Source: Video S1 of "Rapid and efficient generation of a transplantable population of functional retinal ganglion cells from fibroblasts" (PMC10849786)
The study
The authors infect mouse embryonic fibroblasts (MEFs) with lentiviruses carrying doxycycline-inducible transcription factors, and test which combinations can turn them directly into neurons resembling retinal ganglion cells, the neurons that carry visual signals from the eye to the brain.

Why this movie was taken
To follow the behaviour of living cells in culture over a long period. MEFs from C57BL/6 mouse embryos, on Matrigel in a 12-well plate, were induced for 10 days with three factors together (ASCL1, BRN3B and PAX6, called ABP) before recording began. A companion movie shows MEFs given ASCL1 alone. Single panel, greyscale transmitted-light images with no fluorescent marker, so cell types are not labelled and not every cell need be converted. Recorded in the incubator with a JuLI Stage recorder for 50 h; 100 frames, about 30 min apart. The printed clock (hours:minutes:seconds) starts at the beginning of recording, not at infection. Scale bar 125 µm.

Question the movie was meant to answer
How do cells in ABP-treated cultures behave over about two days, in shape, processes, position and relation to their neighbours?

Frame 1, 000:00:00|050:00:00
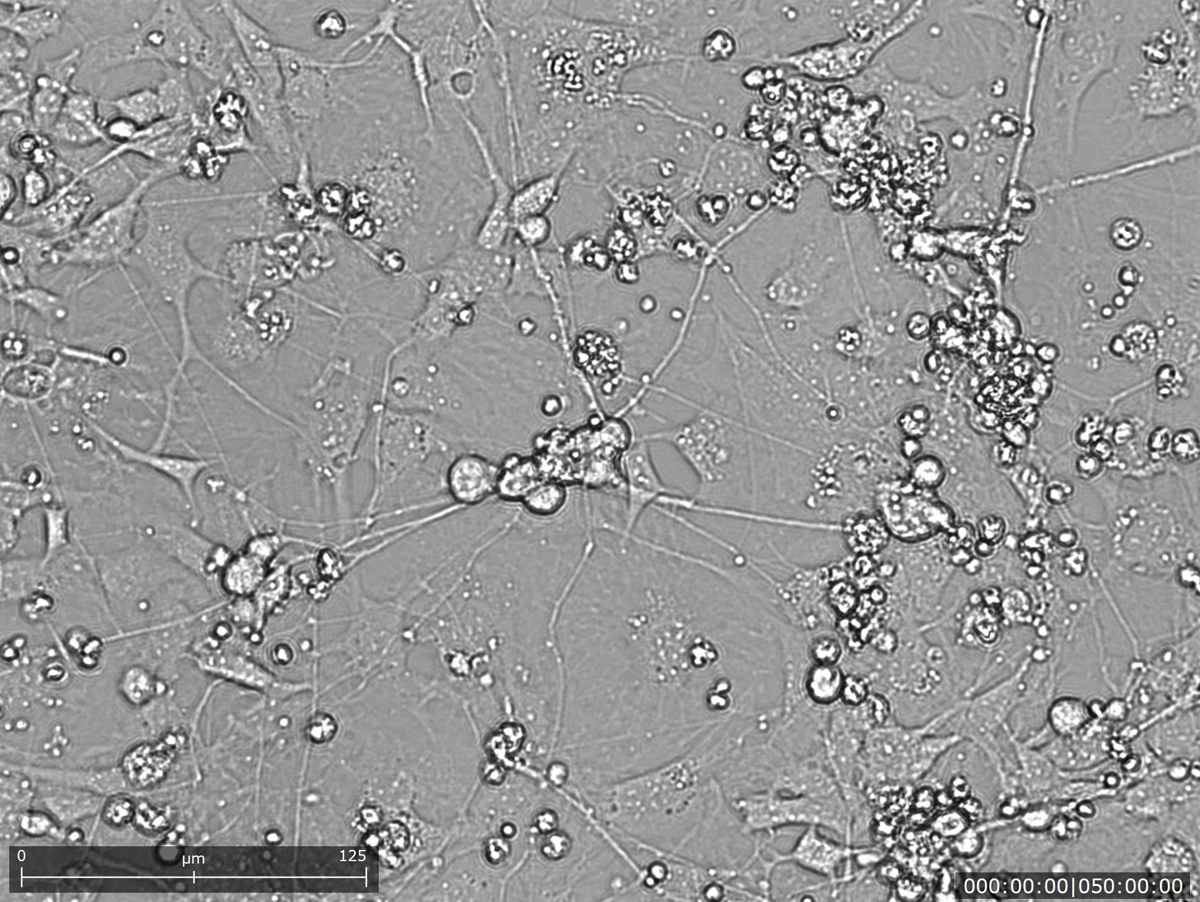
The culture is a mixture of fibroblasts and cells being pushed toward a neuronal fate. ASCL1 is known to open neuronal genes in closed fibroblast chromatin, while BRN3B and PAX6 belong to the retinal ganglion cell and eye-development programmes. A converting fibroblast has to give up its spread, stress-fibre-rich, strongly adherent body for a compact soma with microtubule-filled neurites, usually without dividing. The movie asks what such cells then do: whether they extend or retract processes, move, or join their neighbours.

After 10 days of induction, the two states coexist. Thin, flat cells with granular centres still carpet the Matrigel and are probably unconverted or partly converted fibroblasts. On top of them, compact, refractile cell bodies already sit in groups. The central group sends long, thin processes toward the group at its lower left, the large rounded cells to its right and the spindle-shaped cells above, so the groups look physically linked. Several of these processes run nearly straight for 100 µm or so, which suggests they are under tension, and the thicker ones may be bundles of neurites. Many small, blebbed spheres cling to the groups and are probably dying cells and their fragments, a common cost of reprogramming. Shape alone cannot prove neuronal identity, and one frame cannot show whether the groups formed by migration.

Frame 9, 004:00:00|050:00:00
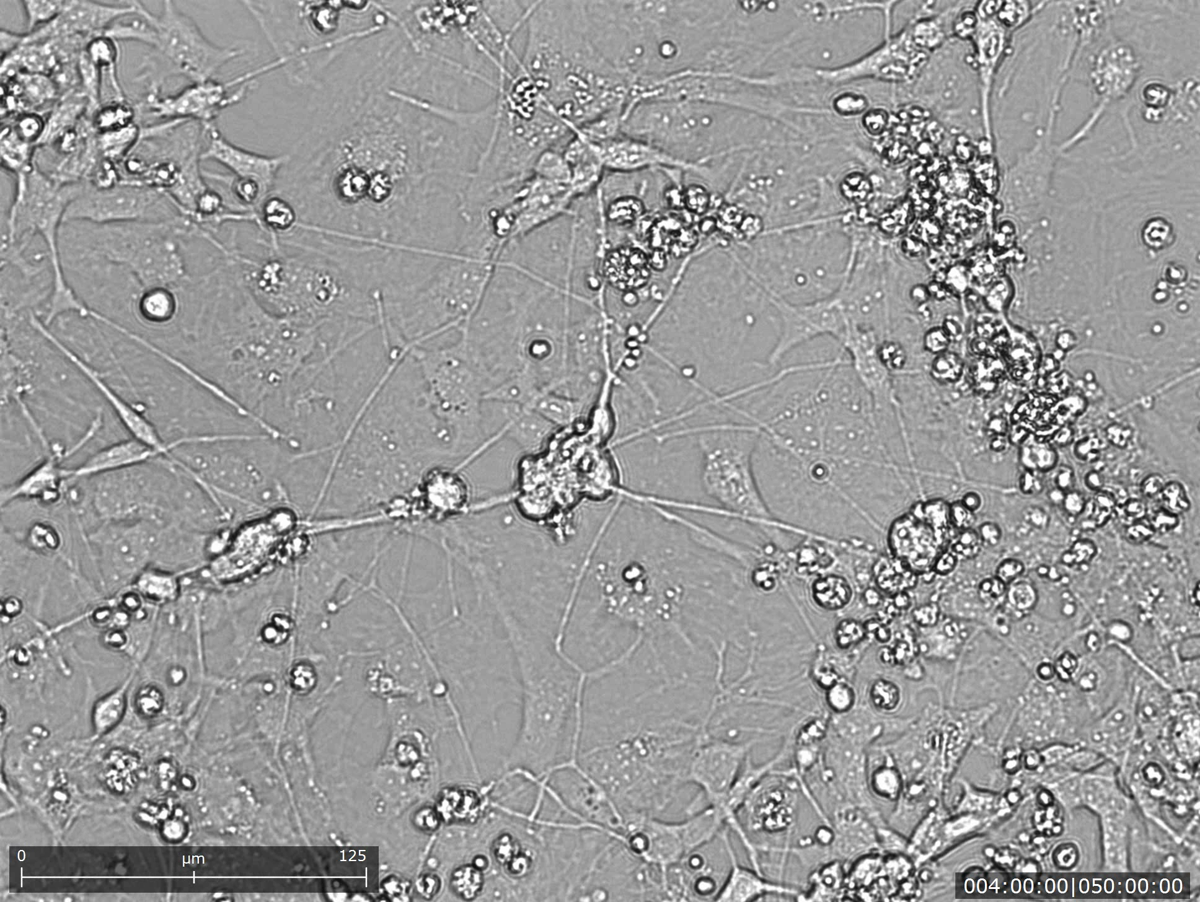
The cell groups are tightening, and the processes between them are being gathered into fewer, straighter cables. The central group, a loose row of rounded bodies at the start, pulls in to a compact mass whose individual cells are harder to tell apart. The large cell and its round neighbour to the right also close up into one ball. Stronger cell-cell adhesion plus actomyosin contraction would probably do this, with weak grip on the Matrigel making it easier.

The large cell at the central group's left end separates from it and ends up strung on the cable to the lower-left group, which itself stretches along that line. Cells may be crawling on the neurites, or being towed by tension. The two upward processes now join above the central group instead of at it, consistent with the zippering known between adhesive neurites, though a cell body also tapers into that stalk. The links persist throughout, but no groups have merged.

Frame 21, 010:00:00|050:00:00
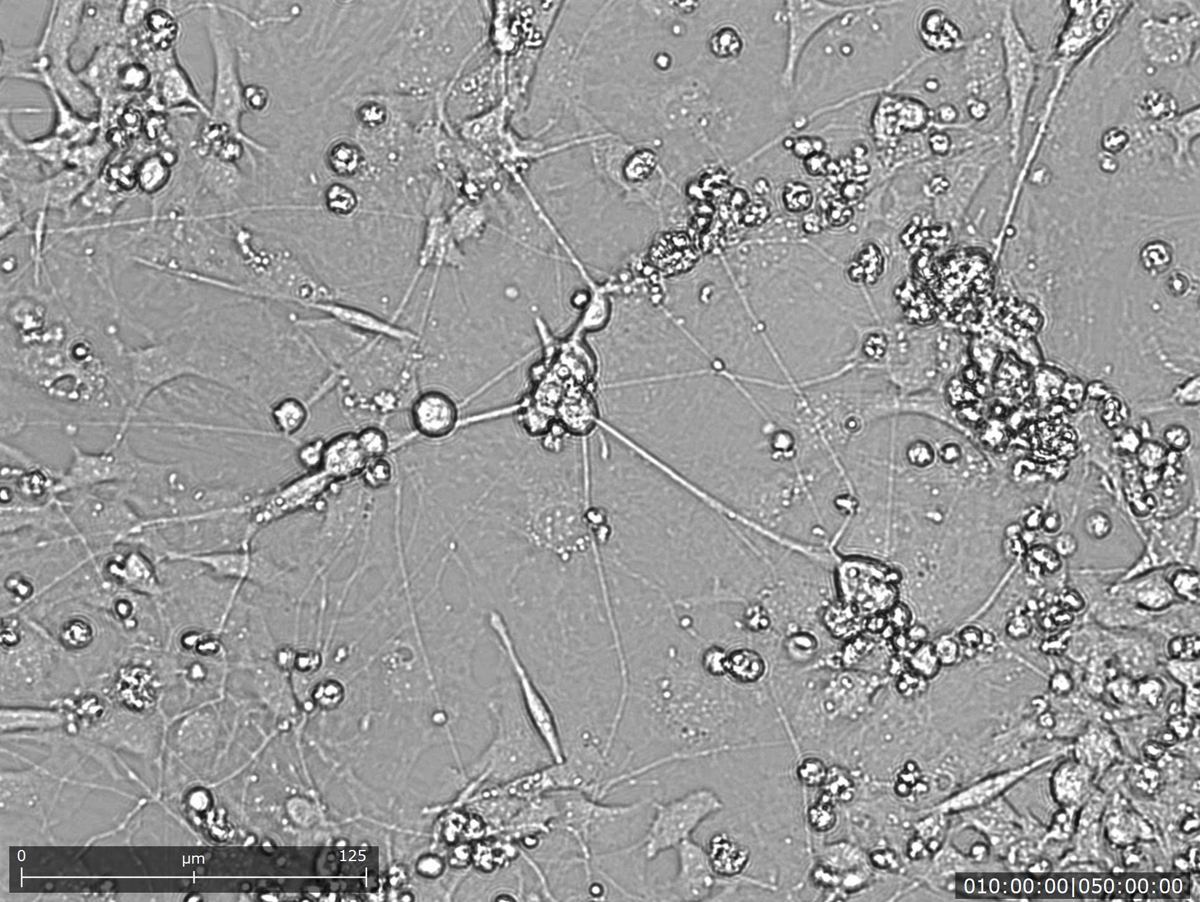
The groups now migrate as linked units, and the network reshapes around its tension lines without breaking. The lower-left group closes about 35 µm on the central group, ending beside the large rounded cell on their cable, and the central mass moves about 30 µm toward its upper stalk. The right-hand ball moves about 25 µm too, yet its cable keeps nearly the same length, about 100 µm, while its strands become one straight bundle. Moves in different directions rule out stage drift and suggest each group follows the balance of pulls on it, with adhesion to Matrigel resisting.

Individual cells still move actively. The cell on the left cable stretches into a spindle around 7–9 h, then rounds up again, as expected of a body sliding along neurites. Another body leaves the central mass along the stalk to its fork. Below, a branched, flat cell draws in its arms and crawls off as a spindle, so unattached cells stay motile. The dying spheres gather into tighter clumps, probably carried passively by moving cells and processes.

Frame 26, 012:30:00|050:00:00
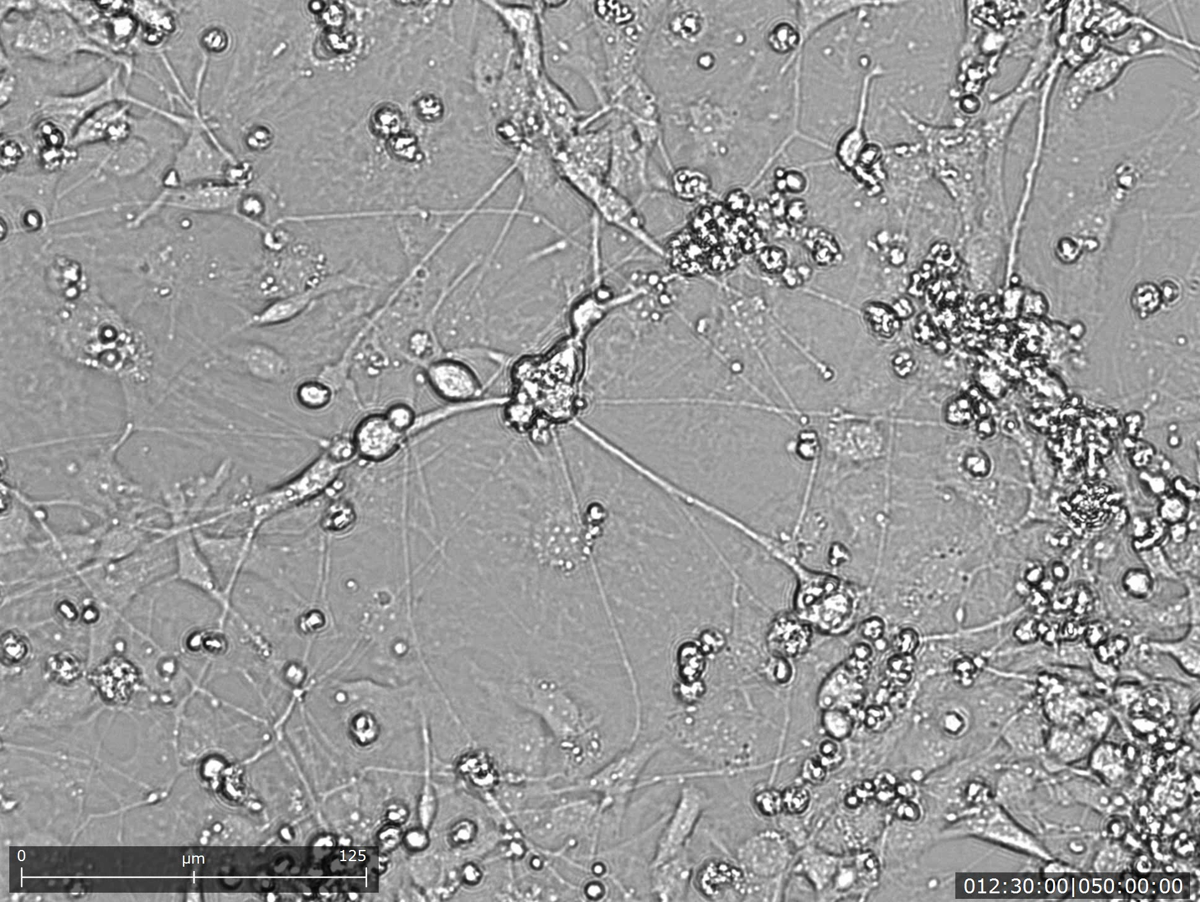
Contraction along the network continues, but the central mass is now nearly stationary, so its pulls are probably close to balance while the neighbours give way. The lower-left group advances about 15 µm, shortening and thickening the cable between them. The right-hand ball moves about 17 µm, mostly down-left. Most of this comes before and while it comes free of the trail of small spheres behind it at 11–11:30 h, so the trail was not what held it back. Its cable stays straight and close to 100 µm long, as expected of a tether that sets its distance from the central mass.

The large cell on the left cable alternates between round and oval, ending beside the cable with little net progress. That weakens my idea that its shape changes mean sliding, and since it does not divide, they more likely reflect cortical contraction and unsteady adhesion.

Above, flat, motile cells stretch into a chain, mostly in the last half hour, ending at the gathering sphere clump. The upper process swings round with them, so migrating cells, possibly fibroblasts, also move the network's anchors.

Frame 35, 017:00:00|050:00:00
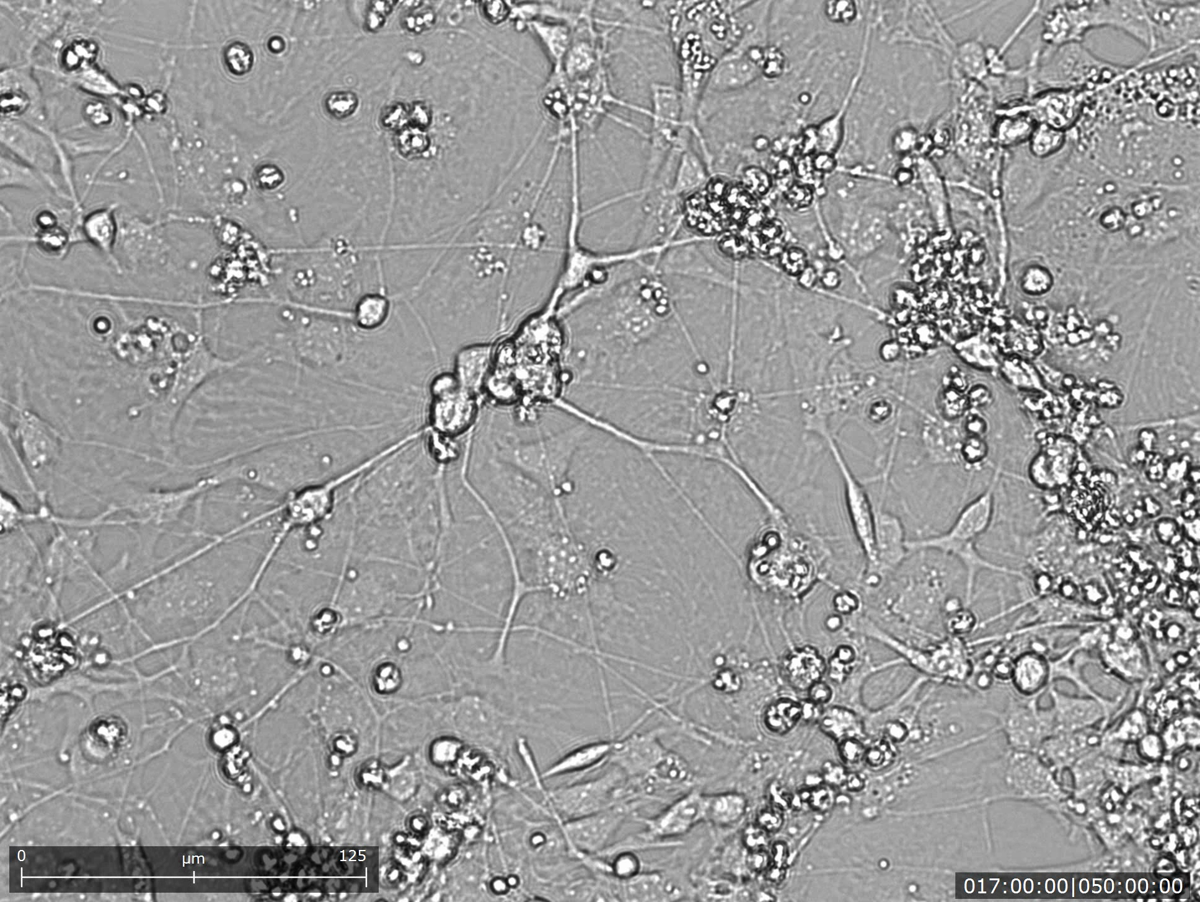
The groups now begin to merge, apparently because the left cable shortens faster than the cells on it can hold their grip. The leading cell of the left group travels about 30 µm along the cable, and the large cell beside it flattens into the gap between that cell and the central mass. By 17 h all three touch, though their outlines remain distinct. The elongated body behind hardly moves. It rounds up and stays about 50 µm back on a thinner, straight strand, so attachment within a group can give way before attachment to Matrigel does.

The right cable stops being straight already by 13 h. A side process that joined it beside the ball meets it progressively nearer the central mass, about 35 µm closer by 17 h, leaving a kink with a shared stem. Advancing zippering, with tension pulling sideways, would explain this.

Above, the flat-cell chain disperses while the stalk's fork stays, now occupied by a triangular body pulled three ways. The chain was therefore a passing anchor at most.

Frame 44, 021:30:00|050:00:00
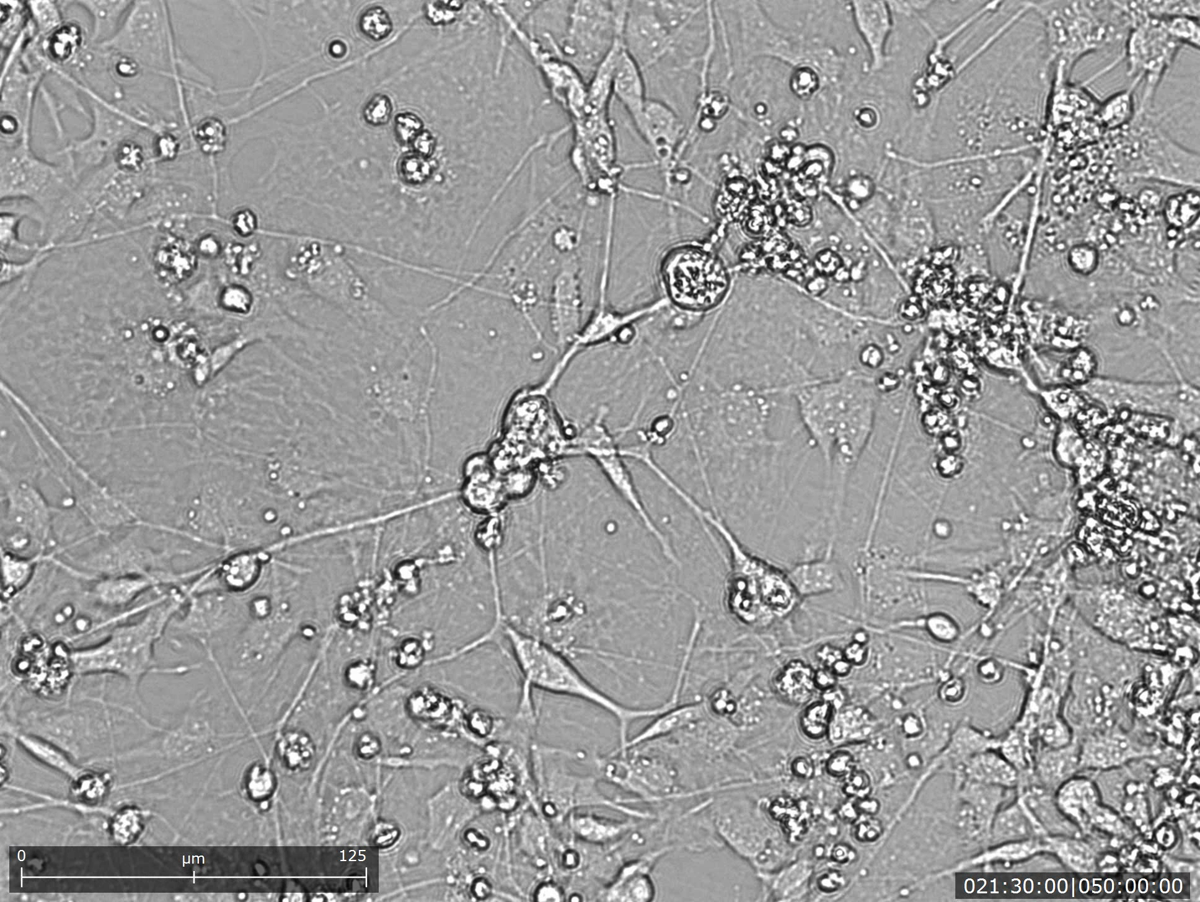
The left group completes its merger: by about 18:30–19 h its leading cells press against the central mass inside one shared contour, although their individual rounded outlines remain visible to 21:30. Adhesion plus cortical contraction favouring cell-cell over cell-Matrigel contact would pack them together like this without fully compacting them. The merged mass then shifts about 20 µm downward. The fork above follows by less, so their straight stalk lengthens from about 25 to 37 µm. The link therefore passes on a pull but does not fix the distance.

Aggregation is not one-way, however. The body left behind on the left cable moves roughly 30 µm farther away, elongating at 20–21 h and rounding again, while the cable lengthens but stays straight. Outward crawling or pull from its far processes probably exceeds the central pull. Below, a spindle cell appears to leave the mass along a process after 20 h and is a branched flat cell by 21:30.

Farther left, a round cell becomes a spindle and travels about 50 µm along its long process by 19 h, resembling soma translocation. A large, granule-filled cell also rounds up on the fork's right arm by 21:00–21:30; death or debris uptake is possible, and no division is seen.

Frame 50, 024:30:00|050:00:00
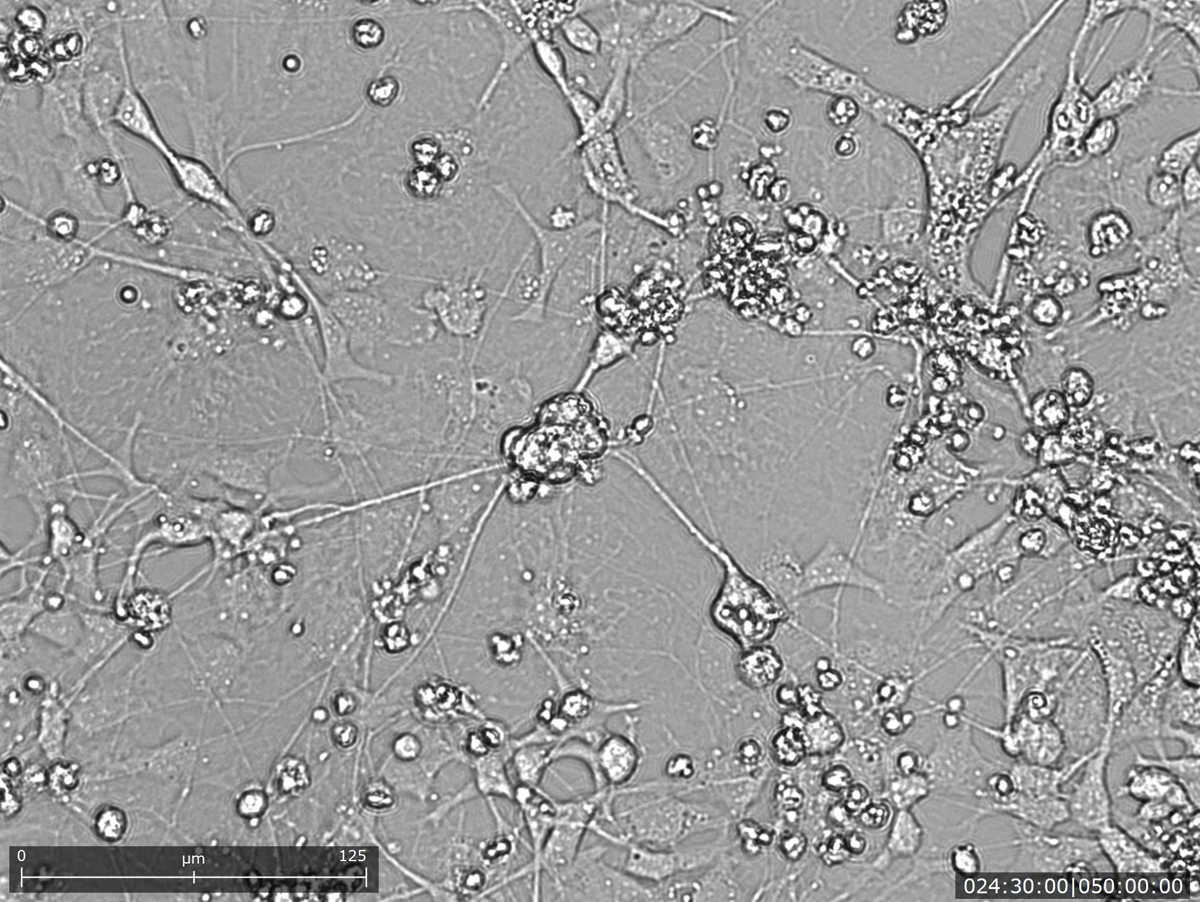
The central mass keeps compacting and now changes its anchors, shifting about 15 µm toward the right cable. Its left cable lengthens by a similar amount yet stays straight, while the upward stalk shortens by roughly a third. The right cable loses its kink. A strand that ends freely beside it at 23:30 is gone by 24:00, so it has either zippered onto the cable or been withdrawn. Below, the branched flat cell leaves its place, and the process that ran to it becomes a straight line toward the lower left, as expected when tension redirects after an anchor is lost.

The large rounded cell on the fork's arm loses its smooth outline by 22:30 and becomes a granular cluster against the fork body. This favours death and fragmentation, though a debris-laden cell is still possible.

Migration continues around the network. The body on the left cable flattens among neighbours, two spindle cells advance in tandem along a strand at upper left, and a granule-filled flat cell spreads at upper right; its concave edges suggest contractile arcs between adhesions.

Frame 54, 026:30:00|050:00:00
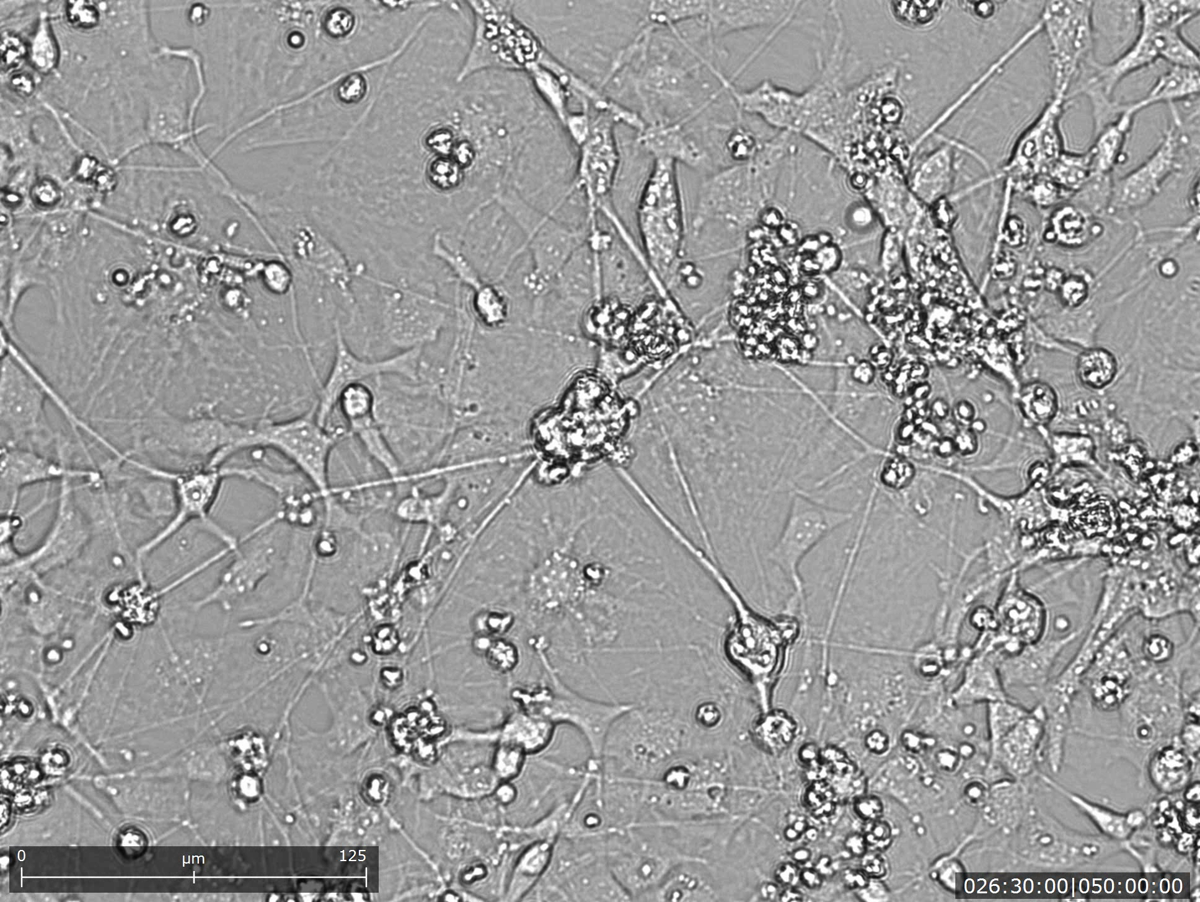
The central mass is now pulled up against its fork while the right-hand ball is drawn the other way, so tension is being redistributed rather than everything contracting inward. The mass moves about 12 µm upward and the fork's granular cluster settles toward it, nearly closing the stalk. Meanwhile the ball shifts about 15 µm away and the right cable lengthens by a similar amount, still straight. That weakens my earlier idea of a tether fixing the distance: the bundle can stretch, or be extended by towed growth. The ball's round companion also separates from it, leaving a short, thick bridge, so the ball probably carries opposing pulls.

At the left, a multipolar cell with taut arms replaces the flat bodies near the cable's end, suggesting contraction between anchors. The tandem spindles part. The rear one backs off about 40 µm, while the leading one apparently runs on about 90 µm and rounds up by 26:30, so only one of the pair reversed. At upper right, the granule-filled cell narrows by 25:00 and lies against the debris clump; engulfment is possible but not shown.

